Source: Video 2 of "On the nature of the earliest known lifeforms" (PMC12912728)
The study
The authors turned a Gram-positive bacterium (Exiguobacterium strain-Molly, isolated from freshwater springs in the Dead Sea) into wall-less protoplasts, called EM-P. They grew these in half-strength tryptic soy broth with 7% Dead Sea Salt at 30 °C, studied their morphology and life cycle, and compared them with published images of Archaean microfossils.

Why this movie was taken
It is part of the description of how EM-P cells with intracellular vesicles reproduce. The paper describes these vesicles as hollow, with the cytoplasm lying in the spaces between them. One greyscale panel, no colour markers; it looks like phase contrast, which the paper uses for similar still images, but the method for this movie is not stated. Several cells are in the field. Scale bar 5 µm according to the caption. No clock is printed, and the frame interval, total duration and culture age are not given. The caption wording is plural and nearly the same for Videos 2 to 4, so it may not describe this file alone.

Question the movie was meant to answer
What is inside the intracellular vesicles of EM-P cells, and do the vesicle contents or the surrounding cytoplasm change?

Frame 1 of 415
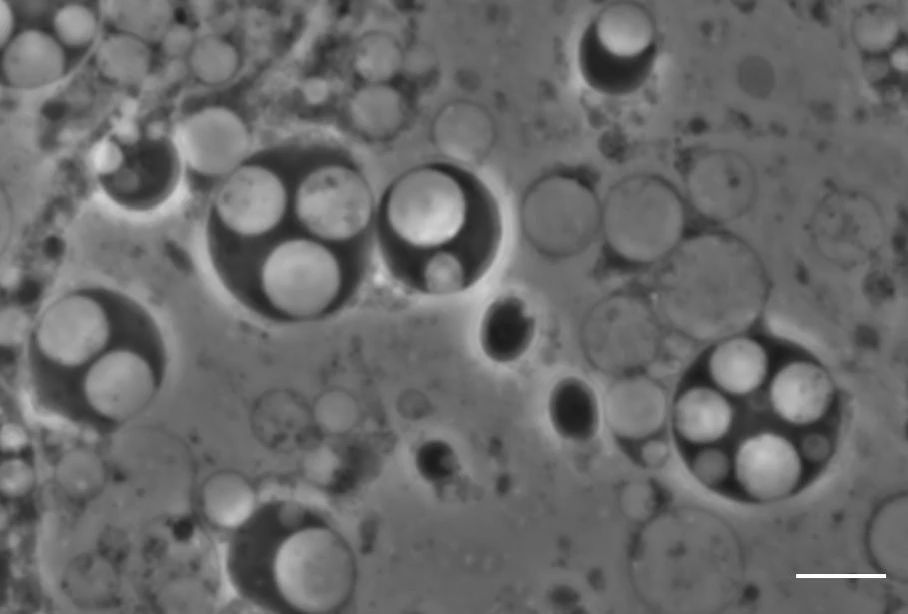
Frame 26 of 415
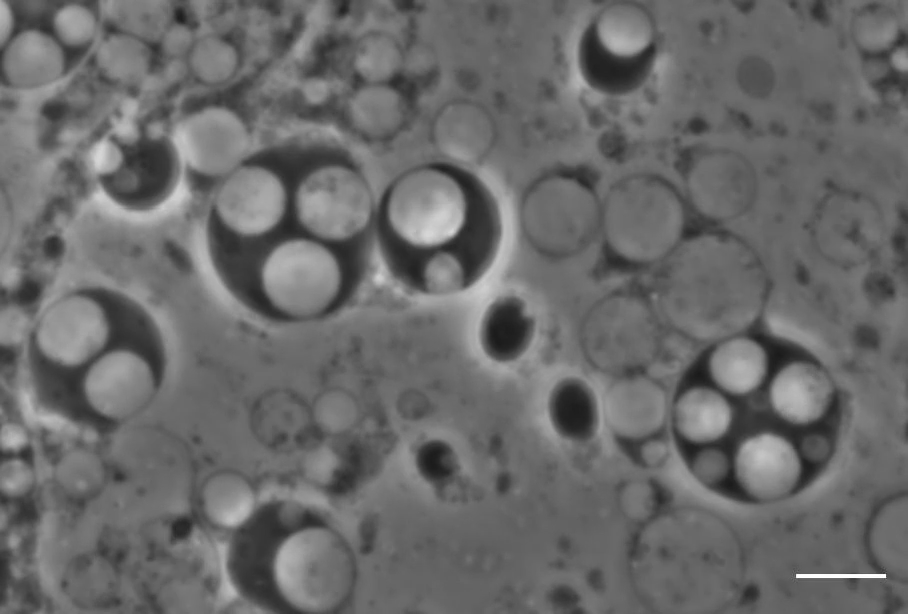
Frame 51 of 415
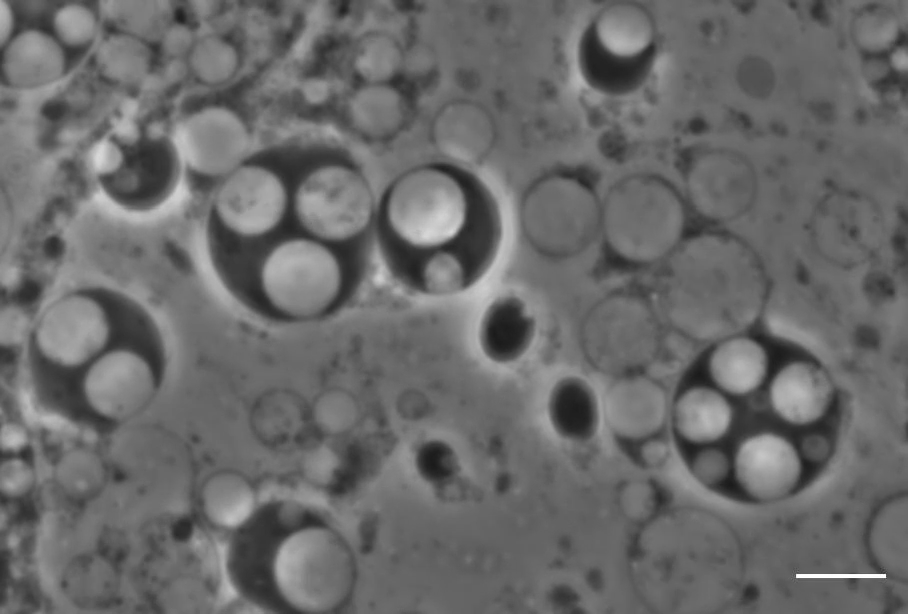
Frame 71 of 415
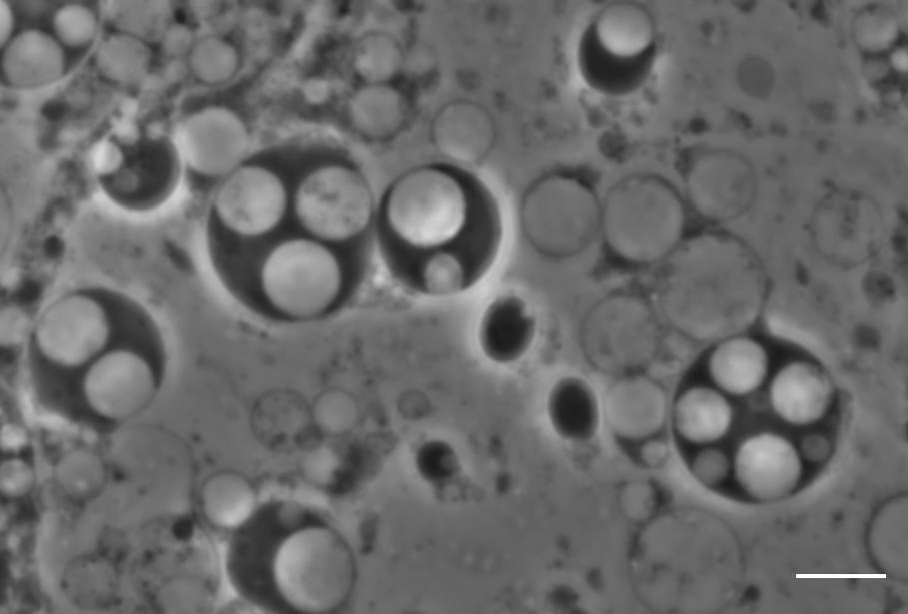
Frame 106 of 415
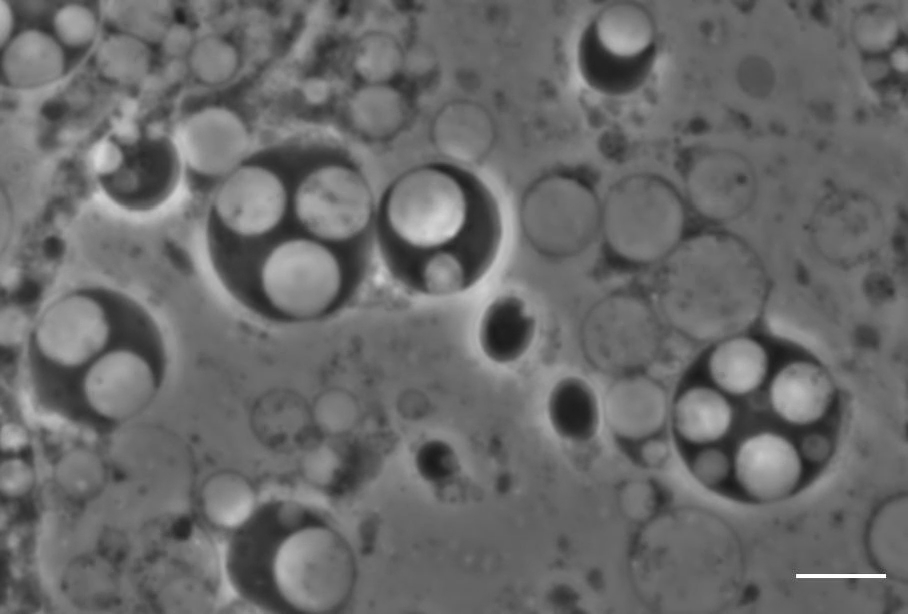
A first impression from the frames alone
Particles move inside compartments while similar small dark bodies in the open medium appear to stay put. Seen: specks rearrange within vesicles and speckled spheres from one distinct image to the next, whereas the scattered small dark bodies between cells keep the same positions in all contact-sheet frames. The notes never use this internal control. It argues against stage shake or focus drift as the source of the motion. Inference: outside bodies are stuck to the glass, held in extracellular material or gel, or are a different kind of object, while enclosed ones are kept from sticking. If particles were regularly released alive and free, mobile ones should also be found in the medium, and none is evident here. Mobile ones could have left the focal plane.

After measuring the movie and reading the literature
Moving specks inside vesicles, stuck bodies outside
In this film tiny specks move inside some of the bacteria's bubbles while dark bits outside stay put, but in three or four of five other films of the same cells similar bits travel freely outside, so the still ones here are probably just stuck.

The cause cannot be tested on these files: no focus series, passivated glass, wash or clock exists. What can be tested is the contrast, and it holds in this movie.

The file has 83 distinct images and about 0.3 px of drift. A blob in the medium is still in place 20 images later in 96.7% of 673 sightings; in vesicles this is 23.5% of 68 and in pale spheres 26.1% of 92. One tracker applied to all small blobs lost 8 of 257 in the medium within ten images, but 42 of 62 in vesicles and 46 of 77 in pale spheres. Outside bodies are larger on average (sigma 5.5 against 3.5 px), yet 18 of 41 are size-matched and step about 0.45 px per image.

Several measurements limit this. A few outside bodies creep or wobble beside debris, one by about 11 px, and the medium exceeds its bright null at the stricter threshold. Two size-matched bodies have raised variance. Two of 11 vesicles and 8 of 17 pale spheres show no mover, so being enclosed does not by itself mean containing moving specks. Injected specks of amplitude -15 were found 98% of the time, but at -10 only 2%, so faint free specks could be missed.

The outside bodies are therefore a valid control against shake and drift. The further inference, that a static medium speaks against release of free particles, does not generalise. Outside tracks with net travel of at least 0.6 um number 193 of 207 in Video 4, 6 of 6 in Video 1 and 11 of 11 in Video 10; Video 5 is mixed, 15 of 30, near a lysing cell. Video 3 resembles this movie, with 2 of 32. Video 4's motion is mostly flow, so it shows unstuck bodies, not proven diffusion, and that they are released enclosed specks is assumed from similar size.

The simplest reading, inferred, is that bodies in this field are stuck to glass, each other or extracellular material, while lumens are fluid. Dilution and focus may add to it. The paper's stills show released clusters dispersing, debris and extracellular DNA. The nearest paper, PMC10963365, already reports highly mobile enclosed daughter cells, release and debris. What remains new is the within-field count, of modest interest.

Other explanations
1) Stage shake or focus drift makes the inside motion: excluded for the strong signal; the same images hold persistent outside bodies and quiet vesicles. <0.03.
2) Outside bodies are a larger or different class: partly true (5.5 against 3.5 px), but 18 of 41 are size-matched and still nearly fixed. About 0.5 as a contributor.
3) Mobile specks outside are diluted or out of focus, leaving only stuck ones visible: Video 4 has about 3.4 outside against 69 inside per 100 um2 (inside null 48, so only indicative). About 0.5, compatible with the best account. Focal plane untested.
4) Specks are not released mobile: unstuck outside bodies in Videos 4, 1 and 10 argue against it if they are the same objects; the source paper also shows released clusters dispersing. Origin by release was not followed in any movie. About 0.07.
5) Extracellular gel or DNA holds them: the paper images extracellular DNA around lysed cells; untested here. About 0.2.
6) Compression freezes faint motion: cannot be excluded for specks weaker than about -15.

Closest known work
PMC10963365 (nearest; opened, keyword passages): same strain and group; daughter cells in vesicles are 'highly mobile'/'highly motile', are released by rupture of cell or vesicle membrane, and after 5-8 days most cells are tiny daughter cells with much debris; movement persisted after azide or aldehydes. Same: enclosed motion, release, debris. Left as new: only the within-field count of persistent outside bodies against mobile enclosed ones. PMC3368840 (opened, keyword passages): Listeria L-form internal vesicles released intact; no mobility comparison in passages read. PMC4038436 (not opened, abstract opening only): Brownian-like micro-particles in banana cells; a lead only. PMC12912728: source paper.

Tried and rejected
Residual autocorrelation is alike in quiet medium and active lumens (compression or smoothing), not used. First medium mask gave false mobile tracks from a missed sphere. Step sizes of 4-5 px from nearest-neighbour linking are gate-limited and larger than the 1.7-2.7 px of survivors in the common tracker, which in turn loses fast specks; no diffusion coefficient claimed. Inside counts in Videos 1, 3, 4 have bright nulls nearly as high as the signal. My earlier statement that no other movie shows a static medium was wrong: Video 3 nearly does. Earlier statement that low variance backs all size-matched bodies was wrong for two of them.

